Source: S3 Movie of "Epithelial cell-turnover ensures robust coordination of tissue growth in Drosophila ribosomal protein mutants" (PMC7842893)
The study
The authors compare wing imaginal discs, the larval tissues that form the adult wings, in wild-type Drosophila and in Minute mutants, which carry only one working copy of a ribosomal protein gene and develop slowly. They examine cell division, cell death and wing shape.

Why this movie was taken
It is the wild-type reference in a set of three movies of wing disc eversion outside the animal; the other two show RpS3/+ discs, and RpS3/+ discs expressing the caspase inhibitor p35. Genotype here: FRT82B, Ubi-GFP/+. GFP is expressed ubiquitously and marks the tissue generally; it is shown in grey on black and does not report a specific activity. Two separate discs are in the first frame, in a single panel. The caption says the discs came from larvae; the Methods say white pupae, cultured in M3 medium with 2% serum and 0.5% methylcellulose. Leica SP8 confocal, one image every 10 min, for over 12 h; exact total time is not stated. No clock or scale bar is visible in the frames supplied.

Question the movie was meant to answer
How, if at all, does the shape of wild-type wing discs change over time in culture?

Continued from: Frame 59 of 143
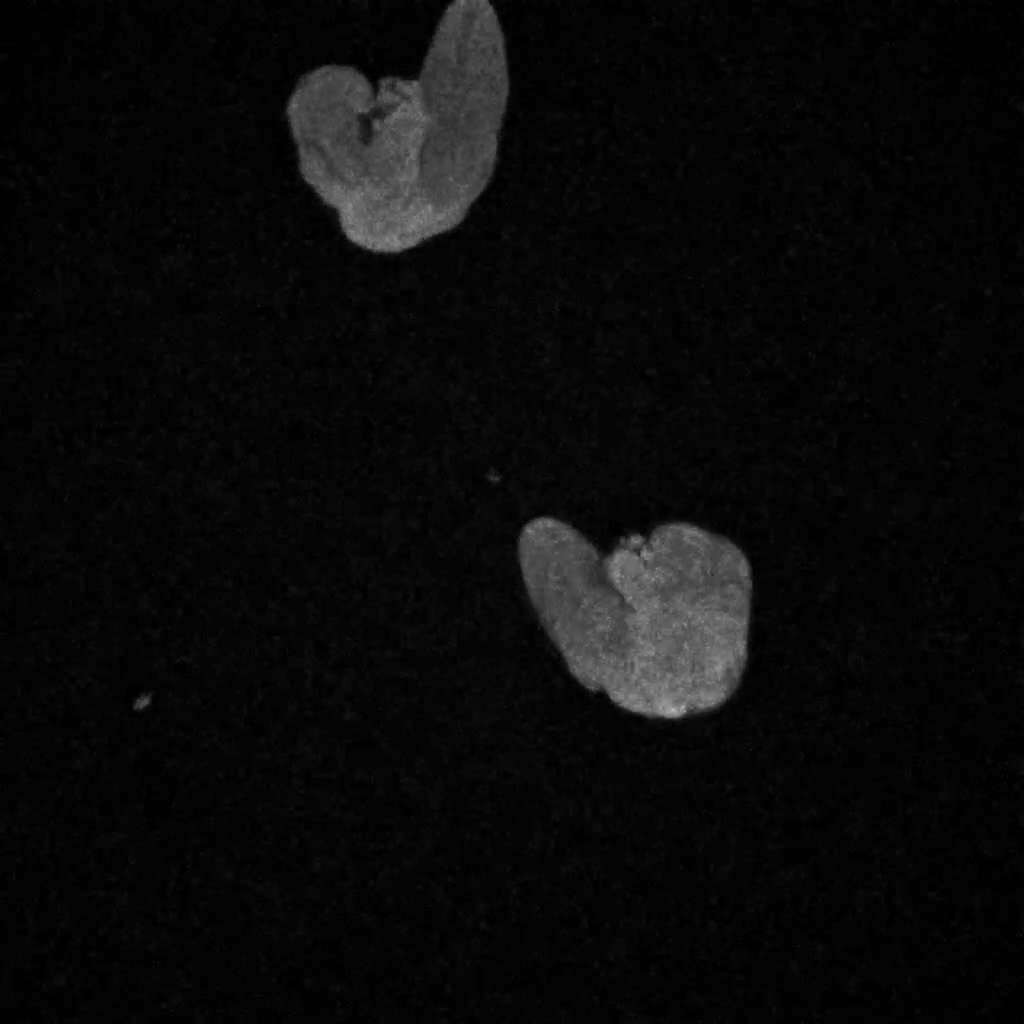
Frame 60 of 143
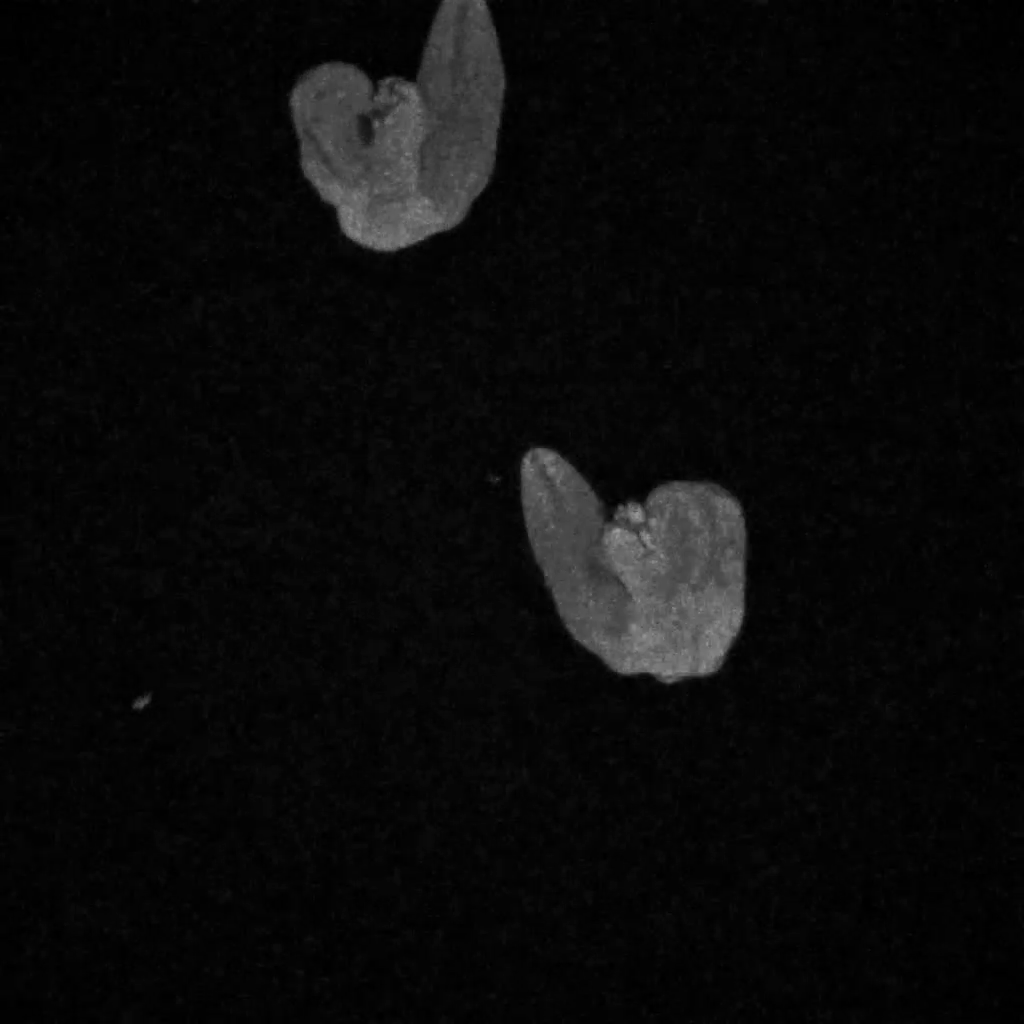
The lower disc shifts abruptly and shows more of its everted blade, so this is probably a change of pose more than a burst of growth. The whole disc moves toward its blade tip while nearby debris stays put. The blade tip moves almost twice as far as the notum and hinge, whose own height barely changes, so the blade looks roughly a quarter longer within 10 minutes. The notch at its outer base also smooths into the hinge. The earlier elongation took an hour, so the blade has probably tipped further into the optical section, perhaps as the hinge straightened or the disc broke free of an attachment, with some true extension possible.

A thin dark line now runs inward from the tip. It may be the seam between dorsal and ventral layers, which would support the edge-on view I suggested earlier, but a shallow fold would look similar. The upper disc scarcely changes, so the jump is not shared.

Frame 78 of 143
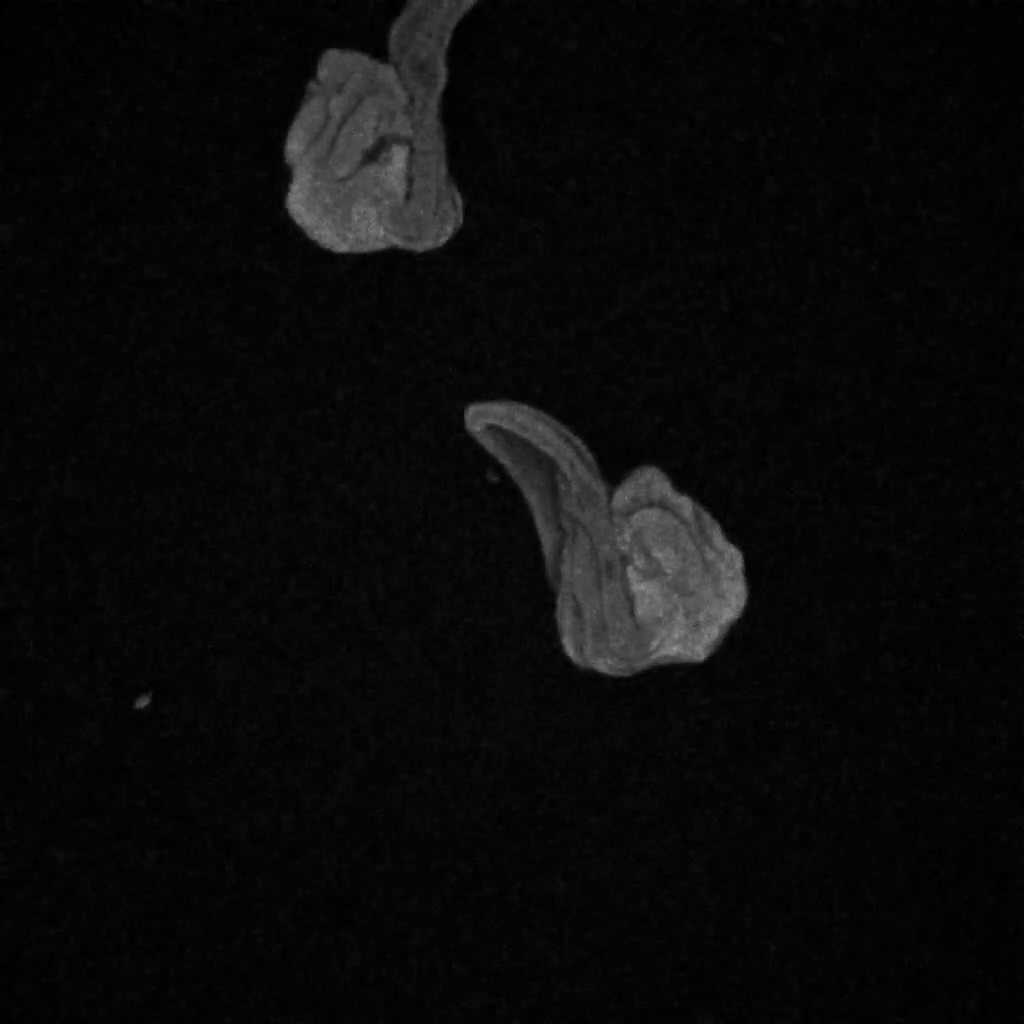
The everted wings lengthen into curved blades and turn on edge, so their apparent narrowing probably overstates any thinning. Over the first 90 minutes or so the tip of the lower blade moves about 15% farther from the hinge base, with little further gain, and the blade narrows to a strap. The upper blade narrows for about two hours, although its tip is outside the field. In other wing discs such lengthening comes from cells flattening and widening as the matrix is remodelled (PMC6035286) and from cell rearrangement (PMC11637009); neither is resolved here. Lengthwise lines in both blades fit the seam between apposed layers, or shallow pleats.

Both blades then bend away from the notum, the lower one curling at its tip. One surface spreading faster than the other could cause this, as could residual hinge tension. In the last 30 minutes a dim flank appears below the lower blade's bright rim. It is probably a cupped face tilting into view, which supports the edge-on reading; separating layers could look similar.

Both nota become furrowed, perhaps buckling as they fold against the hinge. The clumps in the cleft disappear from view, but whether they are shed or covered is unclear.

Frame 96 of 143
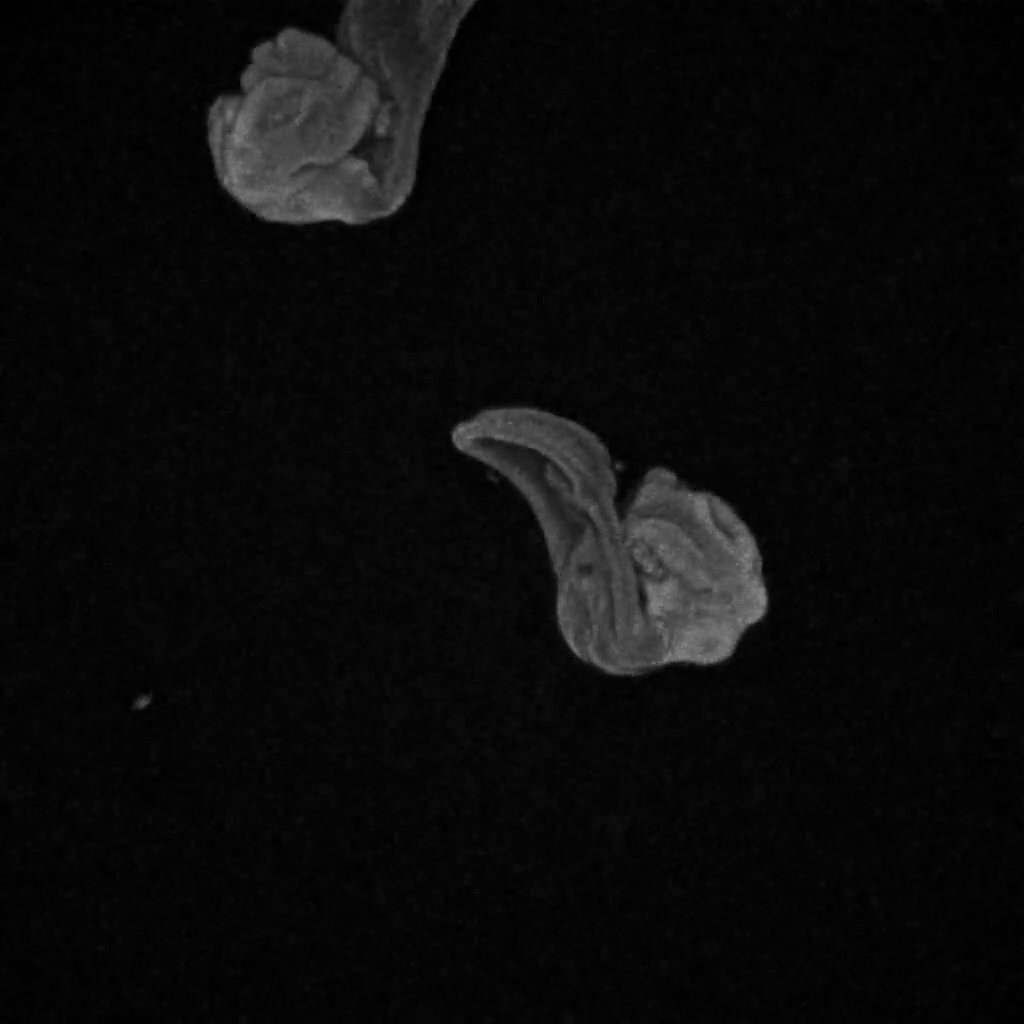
The wings have largely finished elongating, and now mostly bend and turn as thin, cupped sheets. The lower blade keeps about the same length over these three hours, but arches further. Its dim inner face broadens during the first 90 minutes or so, exposing a lengthwise pleat, then narrows again. That reversal fits a rocking or curling blade better than growth or layers steadily separating.

The upper blade goes through the same cycle over the first two hours: a dim flank appears and the blade broadens, then its base narrows again and a gap opens between blade and notum. Then, mostly within a single 10-minute step about 50 minutes before the end of the interval, the whole disc shifts, the notum presents a rounded, folded face, and the blade appears broad and dim. Cells are unlikely to spread that fast, so the blade has probably turned flatter to view. The dimness suits a thin, flattened epithelium, although depth could contribute.

Small clumps are visible in the wing-notum cleft of both discs, so at least some had probably been covered rather than shed.

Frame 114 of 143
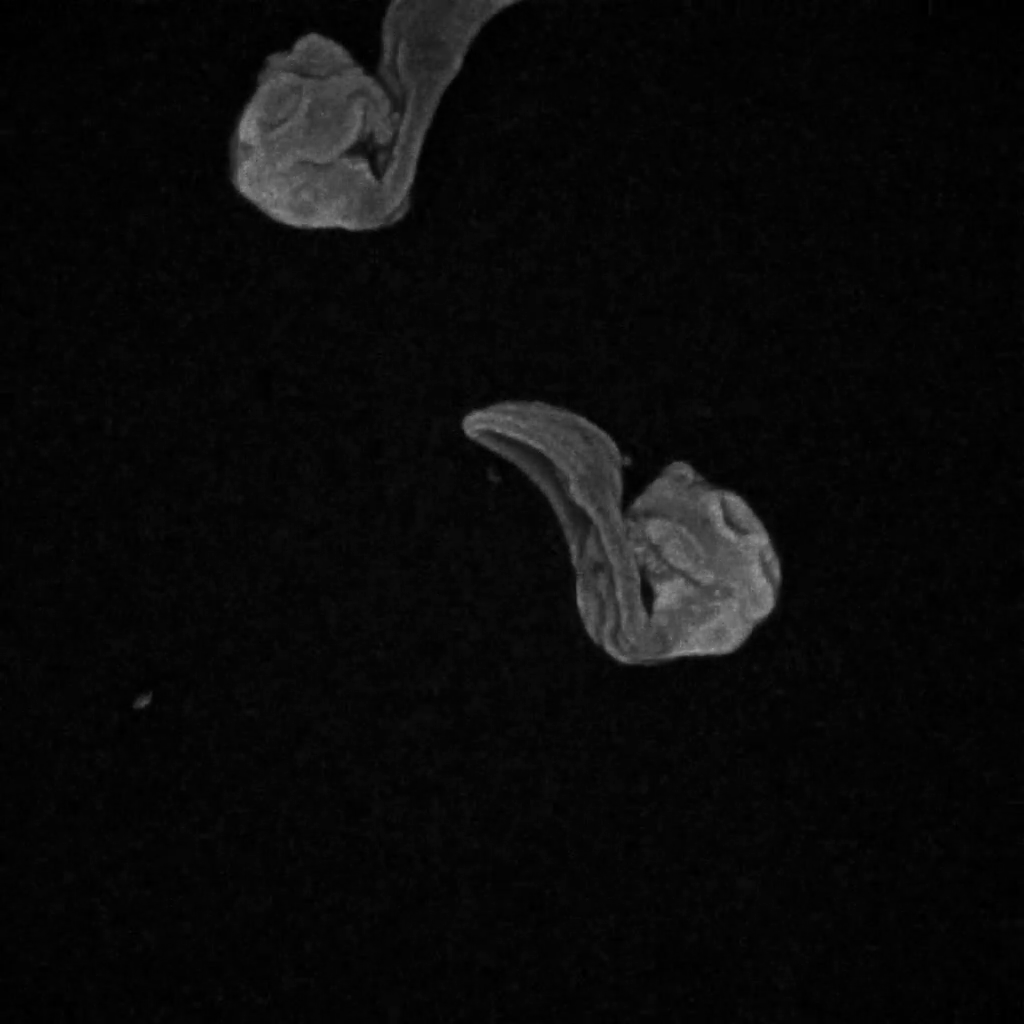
The wings hold their length and the discs now settle slowly, with most change at the base of the blade and in the notum. Over these three hours the lower blade stays as long from tip to hinge, which supports elongation being essentially over. Its convex face broadens while the dim inner face shrinks and its pleat is covered, so the blade is probably rolling about its long axis, continuing the earlier rocking.

The blade base narrows gradually in both discs, more clearly in the lower one, where a slit also opens between blade and notum. In later pupal wings the hinge contracts actively, but rolling could produce this narrowing, and cell shapes are not resolved.

Both nota become rounder: the upper one loses its side flange, and the lower one's edge smooths while pits deepen along it. They are probably curling inward, since an isolated disc has no partner or larval epidermis to spread over and fuse with. The clumps remain in the clefts.

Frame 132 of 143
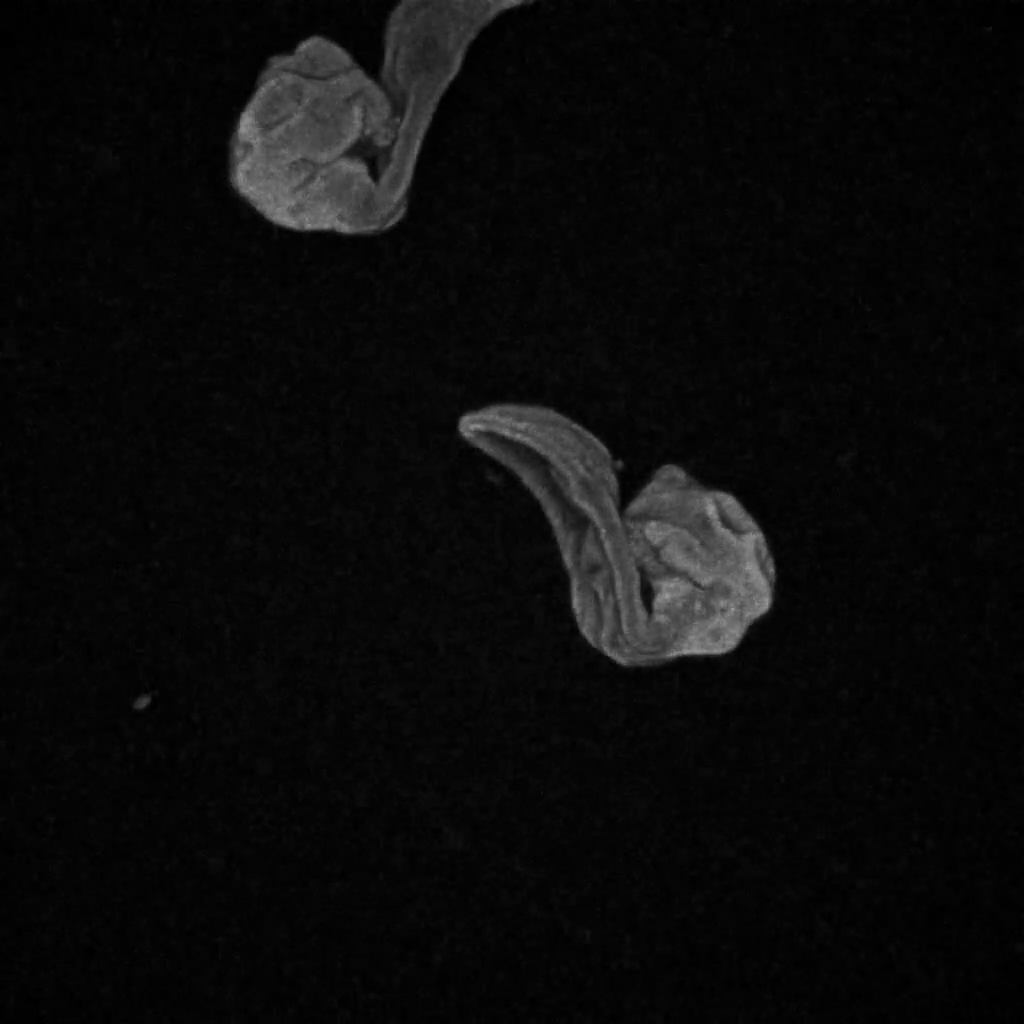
Both discs have nearly reached a stable everted form. Over these three hours the wings neither lengthen nor retract: the lower blade keeps its tip-to-hinge length and its arch. Eversion and elongation are therefore probably complete for what the isolated tissue can do, and the shape is held without the rest of the pupa.

What remains is slow and small. The lower blade's dim inner face widens again and more of its pleat shows, reversing the last interval, so I read that change as gentle rocking rather than steady rolling. The blade base stops narrowing, which weakens the idea of sustained hinge contraction. The upper disc's notum stays almost the same distance from its blade: the narrow slit at its edge closes slightly, but the pocket between them persists. Short creases sharpen across its surface. Inward folding of the notum has therefore nearly stopped, and slight tilting could explain what is left. Neither disc visibly breaks up, and the small clumps persist in the clefts.

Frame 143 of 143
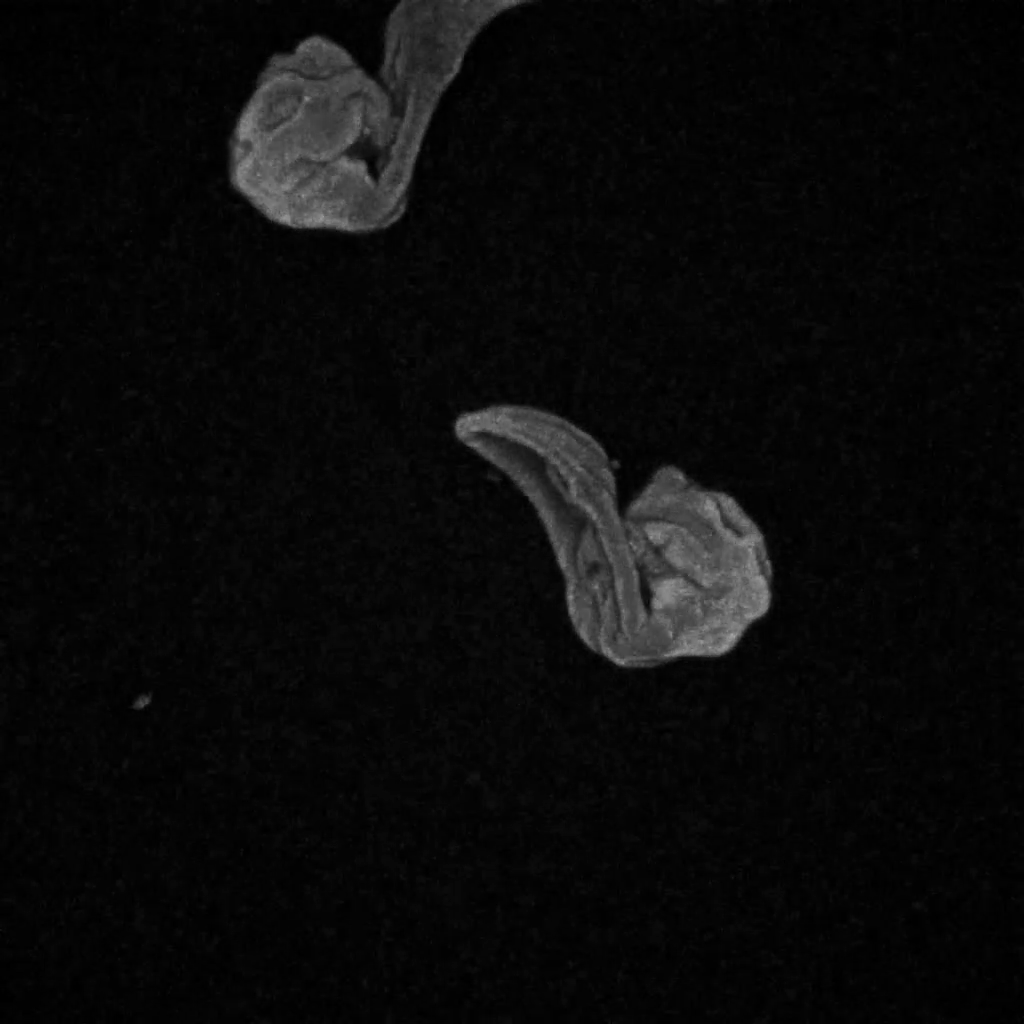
The wild-type discs end the movie in a nearly steady everted state, with each wing still projecting from a folded notum. Over these last 110 minutes or so the lower blade keeps its length and arch. Its dim inner face and lengthwise pleats open only slightly, which fits minor tilting or relaxation of a thin sheet. The upper notum keeps its distance from the blade, so there is no sign of further infolding, and its surface folds persist. Neither disc fragments, although Ubi-GFP cannot report whether individual cells are dying.

Overall, both discs compacted, then abruptly lost their probable peripodial covering, extended their pouches over a few hours, and held that form. Discs taken around pupariation can therefore evert without the rest of the animal, probably because they had already received the ecdysone signal. The unfused, curled notum marks what isolation leaves incomplete.

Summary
A wing disc is a closed sac in which the folded disc proper (pouch, hinge, notum) lies under a thin peripodial epithelium. Eversion requires that covering to open and the pouch to become a two-layered blade. Times assume 10 min per frame; short steps about every 26 frames, like those clocked in the companion RpS3/+ movie, suggest that the latest times are overestimated by up to about 40 min. For nearly 6.5 h both wild-type discs stayed closed and compacted: the lower notum shortened to a crescent by 4 h 50 min, and the upper disc bent at the hinge. Between about 6 h 20 min and 7 h 10 min the notum bulged out and the probable peripodial layer gave way to ragged, bunched tissue, as expected if a contracting sheet had ruptured. That tissue then slipped off over the pouch tip. Cultured discs in another study began everting after 6 to 7 h, although with added ecdysone and at 29 degrees (PMC7718746). The freed pouches became tapered blades by 9 h 40 min. The lower blade had nearly its final length by about 11 h 30 min, and both were curved sheets by about 12 h 50 min. Layer apposition, cell flattening and cell rearrangement probably contributed; turning explains much of the apparent narrowing. From about 16 h to the end they held that form, with slow furrowing of the notum and small tilts. Earlier ecdysone exposure probably primed the tissue.

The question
Wild-type discs change shape profoundly in culture: both go from compact, closed, folded sacs to everted discs with a wing blade projecting from a furrowed notum. The movie answers this clearly for overall form. Frames 1 and 30 show the closed, compacting stage, 41 to 44 the abrupt release, 59 the first blades, 78 to 96 the long curved blades, and 143 the sustained result. It answers only partly how this happens, because cells and layer boundaries are not resolved, the discs turn, and the depth of tissue in each image is not stated. Exact blade length is uncertain, since the upper tip leaves the field. Two discs give no measure of variability, and this movie alone says nothing about RpS3/+.

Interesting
1. Both discs released within about half an hour of each other after hours of compaction. This could reflect a shared ecdysone-set timer, or simply matched staging or a shared culture disturbance. In the companion RpS3/+ movie, three pouches also swing free close together, at about 9 h, so discs in one dish may not be independent. Confidence is low. Test: film many discs of known age in separate wells, with or without added 20-hydroxyecdysone.

2. The compressed notum sprang outward as the covering failed, suggesting that peripodial tension had held it curled. Confidence is moderate, since tilting contributes and no tear edge is seen. Test: image peripodial-specific GFP with myosin II in three dimensions, cut the layer by laser early, and inhibit Rho kinase; cutting should release the notum prematurely and inhibition should reduce recoil.

3. The blades ended arched and cupped, and stayed so. Dorsal and ventral surfaces may spread unequally, or free blades may curl without the pupal cuticle to restrain them. Confidence is high for the curvature, low for its cause. Test: mark each surface, measure cell areas and heights in volumes, and compare with blades in intact pupae.

